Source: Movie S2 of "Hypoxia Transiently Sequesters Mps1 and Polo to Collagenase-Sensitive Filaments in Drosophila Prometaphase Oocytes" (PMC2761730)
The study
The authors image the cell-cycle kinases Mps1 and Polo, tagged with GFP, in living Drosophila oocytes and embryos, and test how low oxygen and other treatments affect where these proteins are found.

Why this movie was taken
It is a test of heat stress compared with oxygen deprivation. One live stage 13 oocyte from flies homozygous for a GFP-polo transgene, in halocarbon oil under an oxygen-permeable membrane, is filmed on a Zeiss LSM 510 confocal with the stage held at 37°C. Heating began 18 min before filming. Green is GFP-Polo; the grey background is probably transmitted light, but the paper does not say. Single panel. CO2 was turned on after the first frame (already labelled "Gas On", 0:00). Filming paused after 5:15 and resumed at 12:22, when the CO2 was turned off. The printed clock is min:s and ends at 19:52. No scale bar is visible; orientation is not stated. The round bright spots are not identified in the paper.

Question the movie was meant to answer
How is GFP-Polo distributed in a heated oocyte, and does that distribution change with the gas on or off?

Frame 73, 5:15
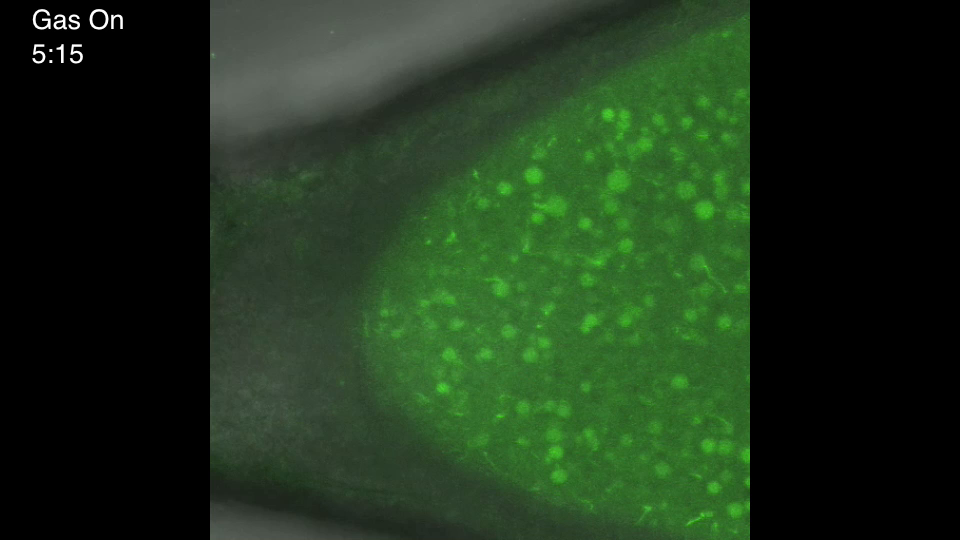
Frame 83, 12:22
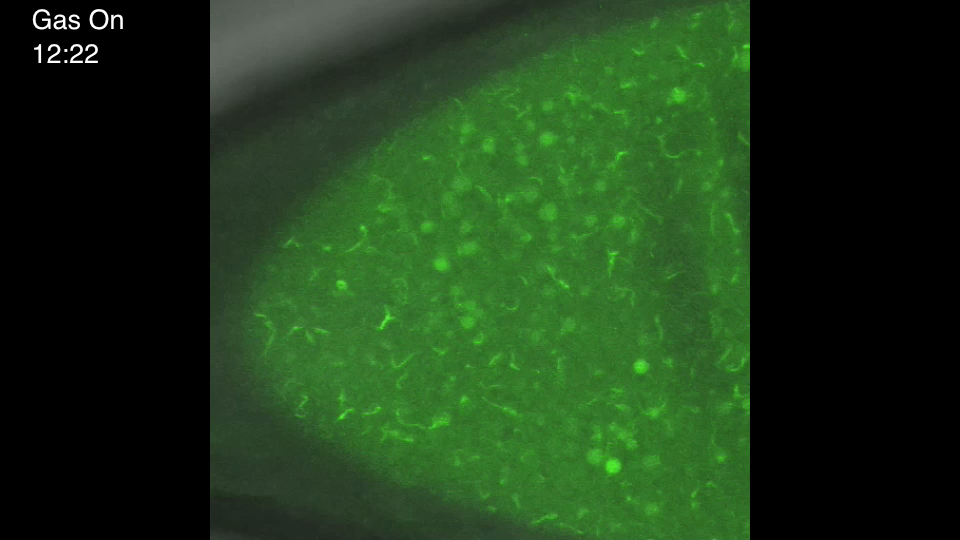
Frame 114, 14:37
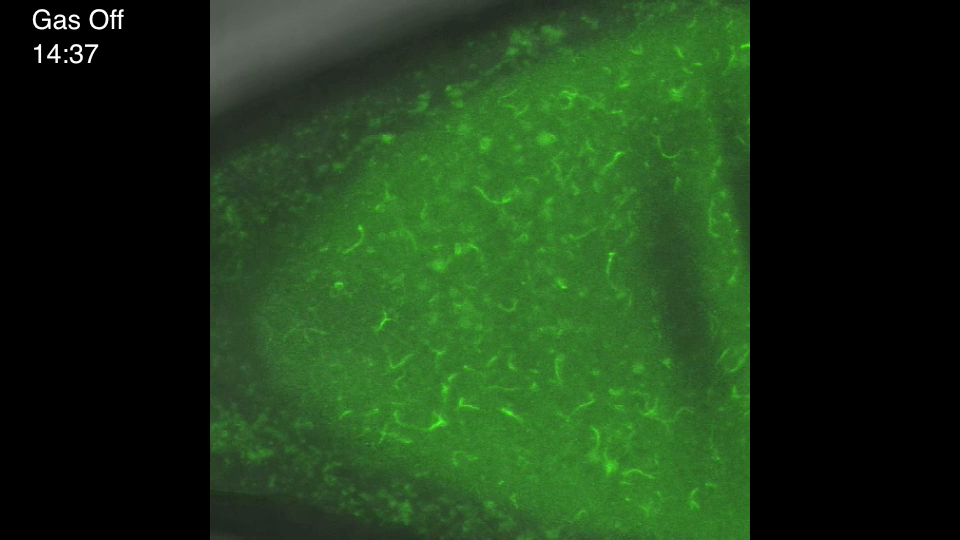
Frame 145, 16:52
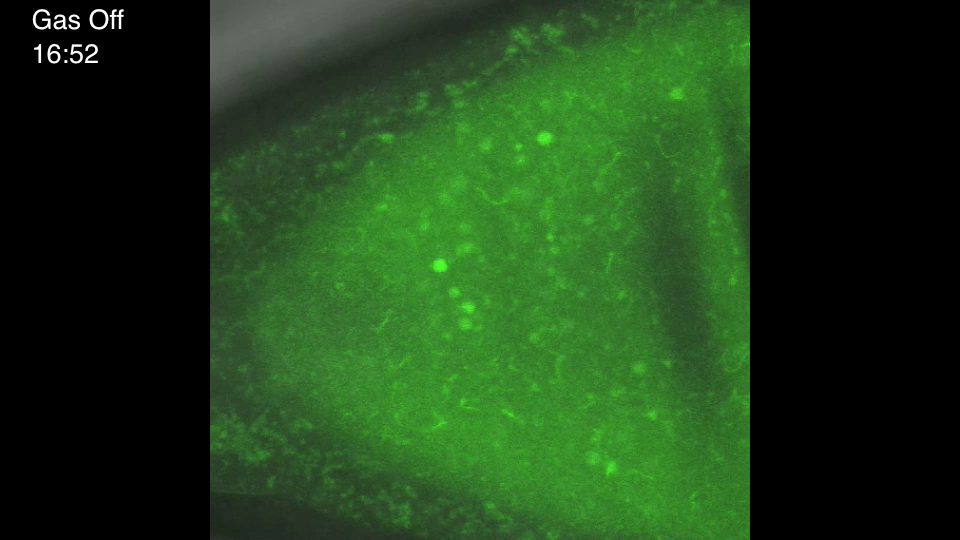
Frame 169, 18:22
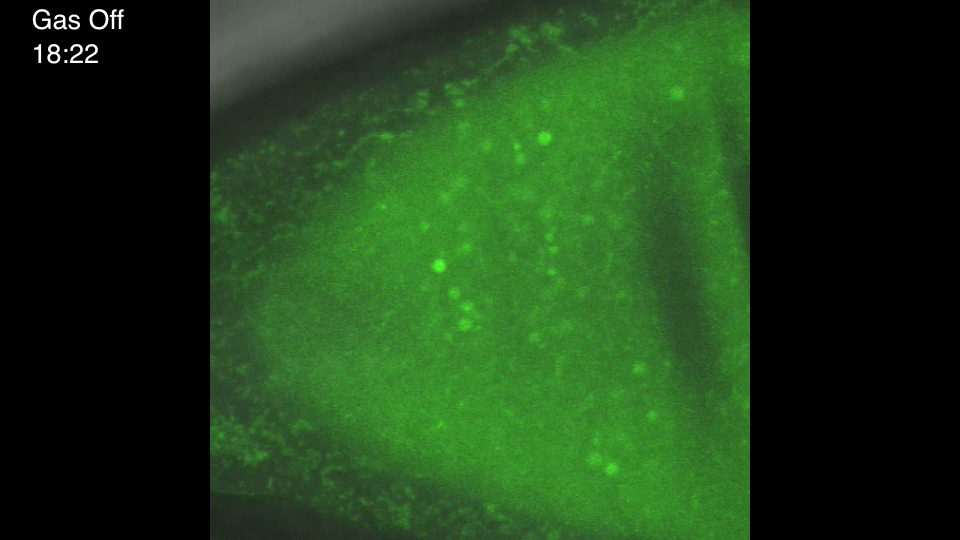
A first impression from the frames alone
Polo joins and leaves filaments with CO2 on and off while the cell stays at 37°C. Frames: GFP-Polo is a smooth haze from 0:00 to 2:15, first faint filaments appear at 3:00, many sharp filaments are present at 12:22, and the haze is almost smooth again by 19:52 with heating unchanged. Inference: the change follows the gas rather than heat, and only a small part of the pool is captured because much haze remains. Oxygen loss with falling ATP is the likely trigger, but CO2 acidification is not separated from it.

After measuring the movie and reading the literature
Polo kinase coats egg filaments when oxygen falls
In one filmed fly egg cell held at 37°C, some fluorescent Polo kinase gathered on thin filaments within about four minutes of CO2 being turned on and left them after the gas was turned off, as the source paper already reports and attributes to oxygen loss rather than heat.

Polo is a cell-cycle kinase that, in late Drosophila oocytes, can sit on filaments scattered through the egg cytoplasm. The finding says that in an oocyte kept at 37°C it joins them with CO2 on and leaves with CO2 off.

What cannot be tested comes first. There is one oocyte and one gas cycle. There is no gas-free heated run, no untagged oocyte, and no oxygen, pH or ATP reading. The field also changes across the filming pause, so no filament can be followed from loading to release.

Within those limits the observation holds. After 18 min of heating the cytoplasm shows round spots and haze, no filaments. Line-like signal outside the spots stays at baseline to 3:00, is about ninefold higher at 3:45, and keeps rising to 5:15. The few filaments clean enough to trace (4 of 4) brighten; 3:00 is borderline and 3:45 definite. After gas-off, signal at fixed positions falls below one third of its peak in 10/10, 19/19 or 25/26 filaments, depending on the frame that defines them. Sub-pixel shifts and brightening haze argue against drift and bleaching.

Some measurements go against a tidy story. Clearing is incomplete: up to 10 of 26 filaments remain faintly detectable at 19:52. An apparent peak 90 s after gas-off depends on the frame used for the mask, so I withdraw it. Haze does not fall as filaments load and later rises by more than they could release. The idea that only a small share is captured is therefore plausible but unproven.

GFP-Mps1 does the same in Movie S1; GFP-Polo embryos in Movie S3 show mitotic foci instead.

Oxygen loss is the best explanation, but the movie alone cannot separate it from acidification. The paper's nitrogen result (data not shown) and azide counts, 34 of 37 against 1 of 33 for GFP-Mps1, favour oxygen. Falling ATP is untested.

None of this is new. The title, text and Movie S2 caption report reversible sequestration by hypoxia, no effect of heat alone, and a normal response at 37°C. Figure 2 shows a second gas cycle for Mps1. All six figures were opened; none shows the heated oocyte.

What is left is timing: onset by 3:45 here against 7-12 min stated. Temperature, protein, microscope and chamber are confounded, so it merits at most a matched 25°C and 37°C comparison.

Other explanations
1. CO2 acidification rather than oxygen loss: the movie cannot exclude it; N2 (data not shown) and azide in the paper argue against. The haze rise after gas-off could be GFP brightening as pH recovers, so acid may affect brightness even if not loading (inference). About 4%. 
2. Delayed heat effect: one oocyte, one cycle, so coincidence is possible here; clearing with heat unchanged and seven further oocytes reported alike argue against. About 2%. 
3. Focus, drift or bleaching: the pause changes field and focus and the peak after gas-off may be focus settling. But loading precedes the pause, and fading occurs with shifts under 1 px, rising haze and still visible round spots. Under 1% for the main effect. 
4. Autofluorescence: no untagged control. Granules outside the ooplasm change the opposite way (lower-left texture 2.7 at 0:00, 2.1 at 5:15, 6.5 at the end), so part of the green rise after gas-off may not be GFP-Polo in ooplasm. Antibody to native Mps1 marks the same filaments as GFP-Polo. Under 1% for filaments.

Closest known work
Nearest: PMC2761730 (opened; source): same movie, same observation, same conclusion. Left over: only the timing in this heated oocyte, which it does not give. 
PMC13245919 (opened by keyword): linear elements of kinetochore proteins in C. elegans oocytes, citing this work; hypoxia appears only in the cited title. 
PMC6403103 (opened by keyword): CTP synthase filaments in Drosophila ovary lengthen after 1 h at 37°C; different protein, heat-responsive. 
PMC11809923 (opened by keyword): checkpoint proteins including Mps1 in Drosophila oocytes; 'filament' and 'hypoxi' hits only in references. 
PMC8641951 (not opened, abstract only): acid-triggered CTP synthase filaments in yeast; bears on the acid rival only.

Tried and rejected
Whole-field ridge counts missed early filaments because spot edges compete (1 object at 3:45); masking the initial spots fixed that. The claim of a contrast peak 90 s after gas-off failed when masks were built from other frames. Sequestered share from filament excess: kept only as a single-plane lower bound. Release rate against Movie S1: dropped, as S1 is a deconvolved projection of another protein on another microscope. Mitochondrial flavin as the source of the returning outer granules: considered, but a search found nothing useful and it is outside this finding.

